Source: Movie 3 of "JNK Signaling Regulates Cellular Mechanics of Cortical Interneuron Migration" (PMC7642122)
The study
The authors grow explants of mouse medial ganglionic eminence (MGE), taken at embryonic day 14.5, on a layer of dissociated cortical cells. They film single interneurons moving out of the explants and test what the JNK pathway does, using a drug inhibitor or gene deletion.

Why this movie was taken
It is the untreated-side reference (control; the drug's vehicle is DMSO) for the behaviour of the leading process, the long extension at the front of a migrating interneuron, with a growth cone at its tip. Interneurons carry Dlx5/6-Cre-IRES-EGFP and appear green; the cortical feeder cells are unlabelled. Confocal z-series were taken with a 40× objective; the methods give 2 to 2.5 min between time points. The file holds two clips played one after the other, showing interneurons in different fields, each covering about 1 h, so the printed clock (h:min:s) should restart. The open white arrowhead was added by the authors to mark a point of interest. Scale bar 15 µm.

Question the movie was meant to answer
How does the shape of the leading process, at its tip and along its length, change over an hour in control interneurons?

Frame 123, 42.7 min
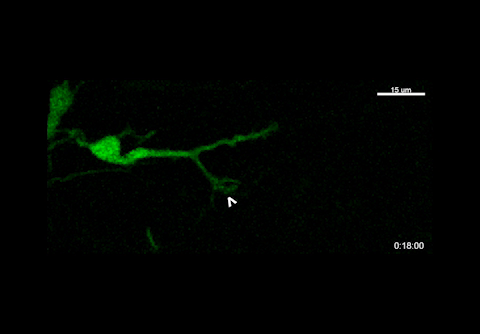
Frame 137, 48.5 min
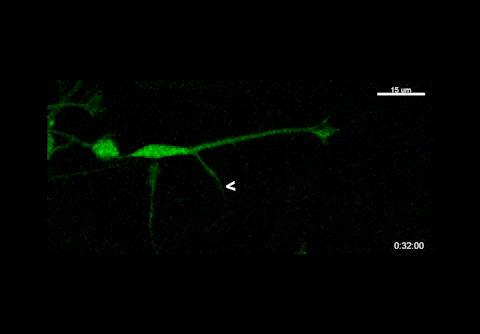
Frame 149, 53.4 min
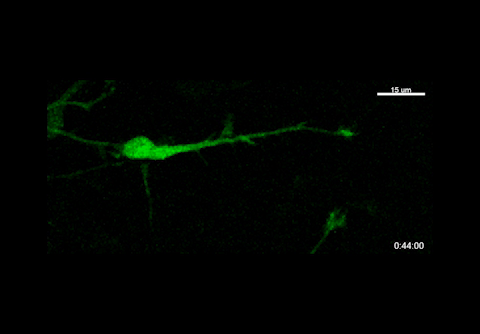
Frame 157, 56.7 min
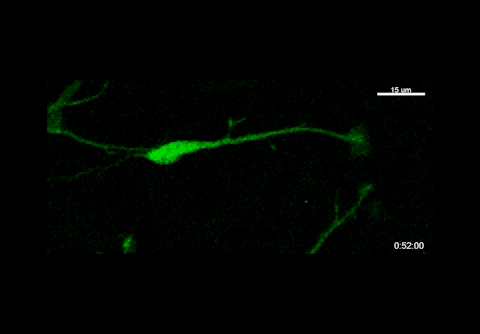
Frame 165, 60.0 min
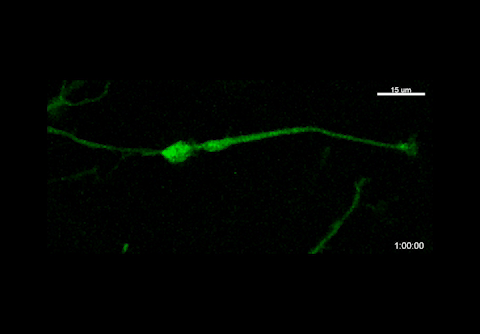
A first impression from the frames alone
The swelling's front stops at the branch base and passes it only after the branch has gone. Seen: from about 26 to 42 min (printed clock) the spindle-shaped swelling widens, but its front stays at the branch point. The branch base itself holds its place on the substrate to about 1 µm by eye. The branch remnant is gone by 46 min, and by 54-60 min the body and a new swelling have moved beyond that site. Inference: a branch base may act as a gate or anchor (adhesion, diverging microtubule bundles, actin at the fork) that holds cytoplasm and organelles back, so branch removal could permit nucleokinesis and not be mere tidying up. The alternative is shared timing without cause, since the swelling may simply have been waiting for the rear to arrive.

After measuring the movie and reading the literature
A side branch does not block the swelling
In one migrating neuron the bulge ahead of the nucleus passed a side-branch site only after the branch had withdrawn, but the main part of the bulge had stopped short of the branch, and in the other two cells that could be tested it passed a branch that was still there.

The tests that decide cause, ablating the branch and comparing many cycles with and without one, cannot be run on these movies. The test that can be run, whether a swelling passes a living branch, came out against the gate: it did in 2 of 3 testable cells.

A migrating interneuron moves in steps: a cytoplasmic swelling pushes into the leading process, then the nucleus jumps into it. The first reader proposed that a side branch holds the swelling back until the branch is lost.

In clip 2 the order is as described. The branch base stays within about 1.3 µm until 42 min, its signal fades between 40 and 48 min, and the front crosses the site at about 50-52 min.

The pinned front is not there for the main body of the swelling. At 26 min the front was 9-12 µm short of the fork and advancing. It came within 4-6 µm at 34 min, fell back 2-3 µm, and moved on as the soma jumped at 40-42 min. A low threshold does place a front at the fork from 22 to 30 min, but the shaft thinned near there before any branch formed, and the branch arm is inside that measurement. When it halted, the swelling was already about 19 µm ahead of the soma, against a published mean of 13 µm.

In wild-type Movie 6 the shaft is swollen 2.5-5 µm beyond a branch still visible and still marked by the authors. In JNK-null Movie 7 a swelling lies 7.5 µm beyond a marked branch.

Some measurements point the other way. Both of those branches were short and shrinking. In Movie 7 the front lingered near the fork from about 27 to 40 min before passing. In clip 2 the separate swelling lasted about 20 min, against a mean of 11. A delay is therefore possible, as is a shared cause for branch loss and nuclear movement.

Figure 2E shows this cell only to 24 min; Figures 2 and 3 measure branching and swelling separately. Figures 4 and 5, on the genetic cells, were not opened. The nearest paper opened, a review, describes branch stabilisation, swelling and nuclear jump as successive steps.

What is seen: one cell in which a branch went before the front crossed, and two in which it did not. The ordinary swelling cycle explains all three; no mechanism is shown.

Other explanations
1. Hard gate or anchor at the branch base (the first reader's reading), about 5%. For: order of events in 1 of 3 cells. Against: the halt is short of the fork in clip 2, and 2 of 3 cells pass a living branch.
2. Soft gate: a long branch delays the swelling or nucleus but a short one does not, about 10%. For: long-lasting swelling in clip 2; lingering near the fork in Movie 7; branches short when passed. Against: clip 2's swelling reached a longer than average distance; no comparison of cycles with and without branches.
3. Common cause: one contractile or polarity switch both retracts the branch and releases the nucleus, about 10%. For: branch loss and soma jump coincide in clip 2 (40-46 and 40-42 min), and in Movie 4 the branch disappears around the soma jump (frames 139-141). Against: cannot be told from coincidence in two cells.
4. Visual impression only: the shaft thins near the fork before any branch exists. This accompanies the best explanation and accounts for the apparent pinning rather than for the timing.

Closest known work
PMC4396449 (opened, passages; review) is nearest: branches extend, one is stabilised, a swelling forms near the cell body, then the nucleus jumps. Same: branch choice and swelling are steps of one cycle. Different: no gate at a side-branch base. With the gate unsupported, nothing is left as new.
PMC7642122 (opened; source): same cells, branching and swelling quantified separately.
PMC11412908 (opened, passages; PAK3): control MGE cells split the growth cone and eliminate one branch; kinase-dead PAK3 gives long centrosome movements in branched processes with slower nuclear movement. Not about passage at a fork.
PMC5532600 (opened, passages): swelling review; no branch gate in what was returned.
PMC5847171, PMC4522564 and PMC10695954: search results only, not opened.

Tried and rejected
Repeated frames removed. Front measured at three thresholds; the lowest agrees better with the first reader but includes the branch arm and the older taper. A second branch in clip 2 (x about 228, 44-56 min) was gone before the front arrived at about 60 min, which fits the claimed order, but the front never stalled there, so it is not a test. Movie 4: swelling far behind the branch. Movie 5: forks near the growth cone or processes from the soma; Movie 8: no usable side branch at the swelling in the frames viewed. Movie 6 from frame 128 on: arm readings not used because another neurite crosses. Growth-cone-splitting clips of the other movies were not analysed.

